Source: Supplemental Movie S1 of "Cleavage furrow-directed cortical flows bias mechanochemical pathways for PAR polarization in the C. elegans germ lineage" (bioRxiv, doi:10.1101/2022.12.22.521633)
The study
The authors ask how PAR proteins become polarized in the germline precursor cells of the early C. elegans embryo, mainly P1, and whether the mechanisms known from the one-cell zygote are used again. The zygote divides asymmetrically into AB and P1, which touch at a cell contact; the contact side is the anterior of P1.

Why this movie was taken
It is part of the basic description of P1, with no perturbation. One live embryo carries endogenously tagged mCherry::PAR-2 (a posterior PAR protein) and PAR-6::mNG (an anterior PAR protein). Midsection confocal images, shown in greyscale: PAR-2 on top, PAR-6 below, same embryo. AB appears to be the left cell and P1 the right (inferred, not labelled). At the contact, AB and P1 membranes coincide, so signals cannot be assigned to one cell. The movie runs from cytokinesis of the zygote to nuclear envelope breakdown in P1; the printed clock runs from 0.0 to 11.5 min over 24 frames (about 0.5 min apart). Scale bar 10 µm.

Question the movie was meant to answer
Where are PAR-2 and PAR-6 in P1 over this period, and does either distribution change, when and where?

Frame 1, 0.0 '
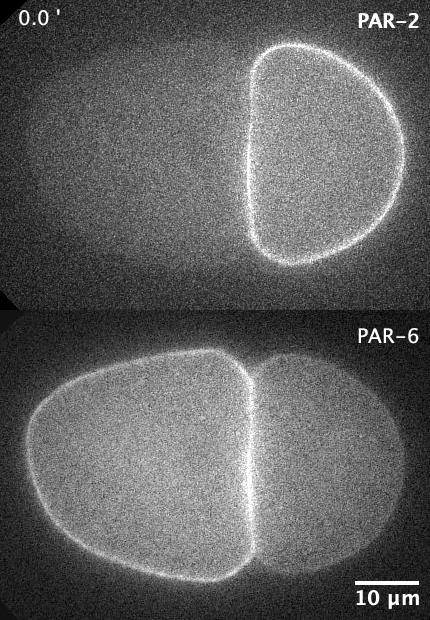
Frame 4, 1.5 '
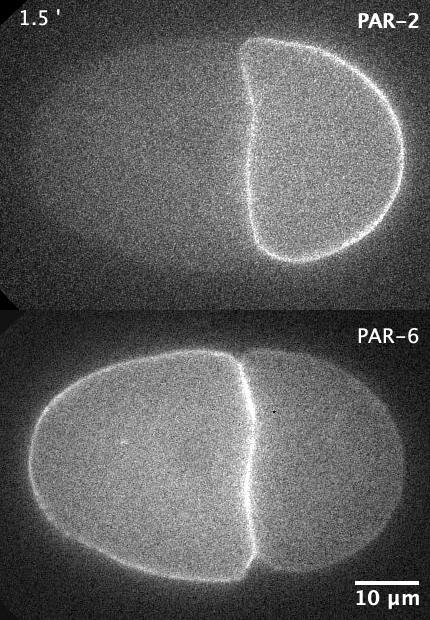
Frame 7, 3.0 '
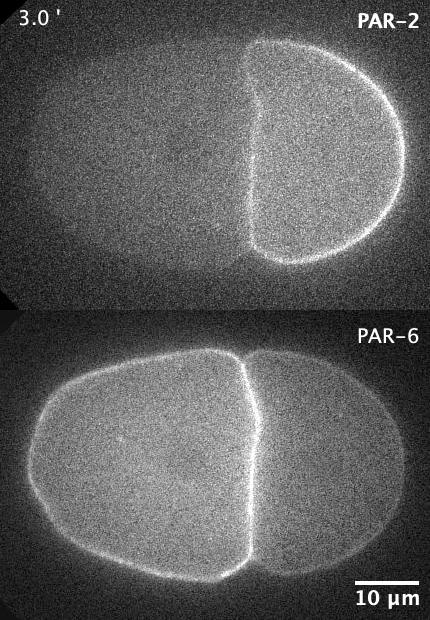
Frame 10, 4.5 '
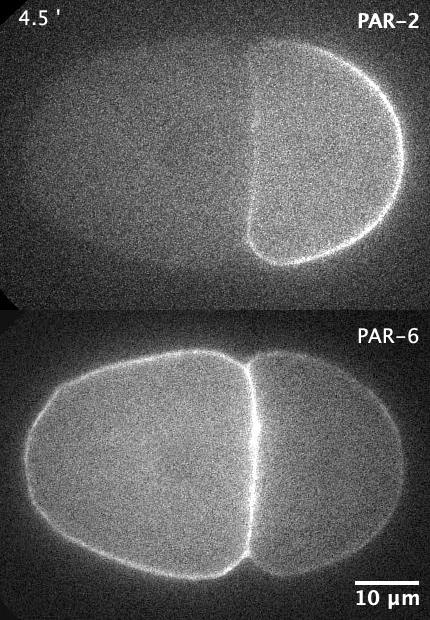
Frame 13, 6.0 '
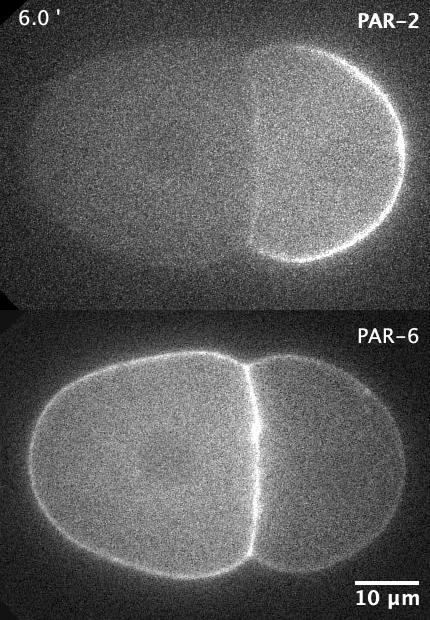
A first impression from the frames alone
P1 is born with PAR-2 all round and clears it from the AB contact only minutes later. PAR-2 rings P1 evenly at 0.0 min, contact included, then weakens along the contact (hint at 1.5, clear at 3.0, near cytoplasm by 6.0 min) while the posterior cap stays bright. P1 therefore re-polarizes from a uniformly posterior-PAR cortex after cytokinesis instead of inheriting a ready-made pattern. Loss at the contact while the posterior stays bright rules out plain photobleaching. In the zygote it is anterior PARs that start all round and are cleared, so P1 runs the problem in reverse. Whether PKC-3 displacement, flow or a contact cue does it is not shown.

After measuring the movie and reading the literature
Newborn P1 clears PAR-2 from its AB contact
The germline precursor cell of the worm embryo is born with the protein PAR-2 all around its edge and loses it from the side touching its sister within about five minutes, which the source paper already reports and measures.

P1, the posterior daughter of the worm zygote, must polarize again before it divides. The first reader saw PAR-2 surround the newborn cell and then leave the side touching AB. In 2 of 2 pkc-3(wt) embryos measured this is correct. In Movie S1, contact PAR-2 falls from 66.5 display units at birth to 36.0 at 3 min and 9.9 at 6 min, while posterior PAR-2 rises from 71 to above 90. In the Movie S4 control, drug-treated and washed out, it falls from 56 after furrow closure to 14-20, slightly above cytoplasm controls.

Simple artefacts do not explain it. PAR-6 on the same line brightens at constant width, and neither posterior nor cytoplasm fades. A membrane marker at the contact persists in Movie S3. AB has no PAR-2 rim elsewhere, and with AB bleached, P1-side PAR-2 is low at the junction at 4 min (Fig S7), although that bleach also hit the contact. No three-dimensional stack is available, and clipping makes ratios approximate.

Some measurements went against the wording. The ring is uneven at birth (contact halves 55 and 81) and loss starts within the first minute or so. Free cortex clears first on the upper side only. Movie S4 does not show this, and the Methods say that domain position varies in P1 and was aligned before averaging. It is one embryo and not a discovery.

The wider reading is partly right. PAR-2 starts nearly uniform, the inverse of the zygote. But 'instead of inheriting a ready-made pattern' goes too far: the authors find a P1-side PAR-3 pool at the contact and propose that furrow flow leaves it there as the cue. Nor is even birth general: several mutant strains begin with low contact PAR-2.

Cause is not tested by these movies. In the paper, PKC-3 inhibition keeps PAR-2 unpolarized, and symmetrized pairs polarize away from the contact in 8 of 8 cases. The myosin experiment does not speak to early clearance, because contact PAR-2 was already low before the temperature shift.

The source paper states, plots and names all of this: uniform pPARs at birth, clearance from the contact in 3-5 min, a sequence inverted from the zygote, with Fig 1B-C and Fig S1A. The nearest later papers opened start from the same fact. The finding is real, ordinary for this study and already reported, so interest is low.

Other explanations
1. Contact tilts or leaves focus (about 2%): against, PAR-6 there brightens at constant width and a membrane marker persists. No 3D stack; it may still affect the moving upper contact.
2. Photobleaching (<1%): against, posterior and cytoplasm do not fall.
3. Early contact PAR-2 lies on AB membrane (about 4%): against, no PAR-2 rim elsewhere on AB, and PAR-2 enters the furrow continuously with P1 cortex. After AB bleaching, P1-side PAR-2 in pkc-3(wt) is about 0.2 at the junction against 0.6-0.8 outside at 4 min (Fig S7). That supports the end state; the bleach also removes contact PAR-2, so it does not give the starting level.
4. Late actomyosin flow removes PAR-2 (about 5%): against, NMY-2 speed rises at about 7-8 min (Fig 1G), after most clearance. The nmy-2(ts) data cannot exclude it for the early phase.
5. Microtubule-dependent clearance (about 3%): against, clearance looks similar in nocodazole (n=2, Fig S5E).
6. Signal from AB contact (about 10% contributory): against, authors cite random orientation of isolated P cells touching non-E cells; untested here.

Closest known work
10.1101/2022.12.22.521633 (source; opened): the same finding with more embryos and perturbations. Nothing remains new in the main claim.
PMC12632793 (opened, passages), same group: P1 starts with pPARs uniformly on the membrane; early cue from contact aPARs. Same start; differs in asking how CDK-1 timing permits polarization.
PMC13170641 (opened, passages), journal version: P1 born with PAR-2 throughout the membrane, with an early posterior bias at t1 in Fig 4A.
PMC10238861 (opened, passages): selectivity of flow transport, mainly zygote; no P1 PAR-2 clearance in passages read.
PMC6776615 (opened, passages): aPARs at later contacts; different stage.
Left over: transient off-centre clearance in one embryo, of a kind the source Methods already mention as variable position.

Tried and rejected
Radial perimeter trace left the contact at the upper corner from about 1.5 min and entirely from 7 min; contact values discarded and replaced by a check. Domain-edge tracing in S4 jumped between frames; unusable. My first draft called the S4 residue untested; with controls it is above cytoplasm (14-20 against at most 6.0). My first draft also used nmy-2(ts) as evidence that clearance survives myosin loss; Fig S2C shows clearance came before the shift, so that is withdrawn. S3 at 0.5 min (PH) gave a mistrace (-13.7) just after the bleach and is not used.

